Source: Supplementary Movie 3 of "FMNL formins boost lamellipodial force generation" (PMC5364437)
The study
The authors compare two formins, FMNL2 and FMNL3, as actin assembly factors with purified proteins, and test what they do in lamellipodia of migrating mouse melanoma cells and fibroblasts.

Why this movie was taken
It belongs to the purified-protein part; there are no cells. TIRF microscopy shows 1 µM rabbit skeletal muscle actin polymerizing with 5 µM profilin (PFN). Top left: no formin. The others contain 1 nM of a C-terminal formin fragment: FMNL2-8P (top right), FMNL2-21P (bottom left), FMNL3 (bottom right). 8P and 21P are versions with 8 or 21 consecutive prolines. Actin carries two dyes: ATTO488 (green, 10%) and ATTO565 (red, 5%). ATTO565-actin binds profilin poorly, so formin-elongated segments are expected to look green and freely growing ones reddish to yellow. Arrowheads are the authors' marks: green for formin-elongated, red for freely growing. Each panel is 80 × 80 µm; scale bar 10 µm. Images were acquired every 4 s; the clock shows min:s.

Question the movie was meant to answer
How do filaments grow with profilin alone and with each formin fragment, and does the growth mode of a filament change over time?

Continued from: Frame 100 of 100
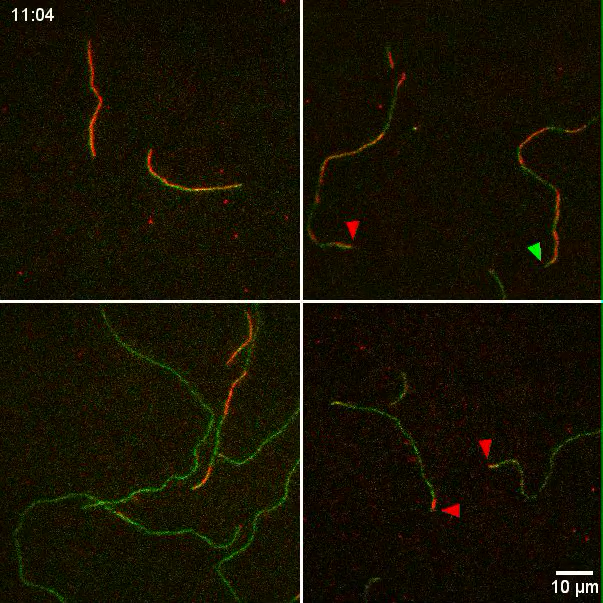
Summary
Actin barbed ends switch reversibly between slow free growth and faster formin-driven growth, and each filament keeps that history in its labels. Free ends take up both dyes. Formin-held ends exclude most ATTO565-actin, as expected if FH1 hands over profilin–actin. With profilin alone, the older filament carries both labels and lengthens slowly throughout, from about 8 to 30 µm by 11:04.

FMNL2-8P ends cycle repeatedly. Runs with a marked start and end last about 0.5–2 min, and the final probable recapture is marked by 10:40. The long FMNL2-21P strand is marked as released by 0:08 and recaptured at 1:44–1:52, then stays formin-driven until it leaves the field by 9:20. The shorter 21P filament is released at 0:48–0:56 and recaptured at 6:32–6:40. FMNL3 ends run for more than six minutes before apparent releases at 6:32–6:40 and 9:52–10:00. Probably each empty end waits for a chance encounter with formin at 1 nM.

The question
The movie clearly shows that growth mode changes over time in both directions, within single filaments (frames 26, 36, 70 and 78). Profilin-only growth is slow, about 13 subunits per second. Between frames 37 and 64, FMNL2-21P adds roughly 45–50 per second and FMNL3 about 29. FMNL2-8P adds roughly 20–30 during its longer formin-marked runs, and 10–17 while marked free. In the companion movie without profilin, FMNL2 and FMNL3 filaments stay shorter than actin alone, so the speeding-up seen here depends on profilin.

The ranking of the fragments is only partly answered. FMNL2-21P is the fastest, and its long strand and both FMNL3 ends appear more processive than 8P (frames 47, 64, 84 and 96). However, only two marked filaments per formin were followed, several runs are cut off, the shorter 21P filament also released early, and the formins are unlabelled, so occupancy is inferred.

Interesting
1. The FMNL3 end released at 6:32–6:40 adds 1.5–2 µm of ATTO565-rich polymer in about 50 s, then does not measurably lengthen to 11:04. It may be stalled by photodamage, surface sticking or a contaminating capper. I am fairly sure of the arrest, not its cause. Varying illumination and surface passivation would test this.

2. FMNL3 and 8P elongate at similar speeds, yet their runs differ greatly, while 21P is both faster and, on its long strand, processive. Speed and processivity may therefore depend on different features, such as FH1 delivery and FH2 grip. For mDia formins, FH1–profilin contact with the barbed end also slows dissociation (PMC5969902), so proline number could affect both. This is tentative. FH1–FH2 swaps, with many filaments and labelled formin, would test it.

3. FMNL2-21P strands repeatedly touch and separate, then run closely together late on. This could be chance overlap, crowding or weak bundling. I favour overlap, with low confidence. Adding the fragment to preformed filaments, then using low-speed sedimentation and two-colour TIRF, would test bundling.

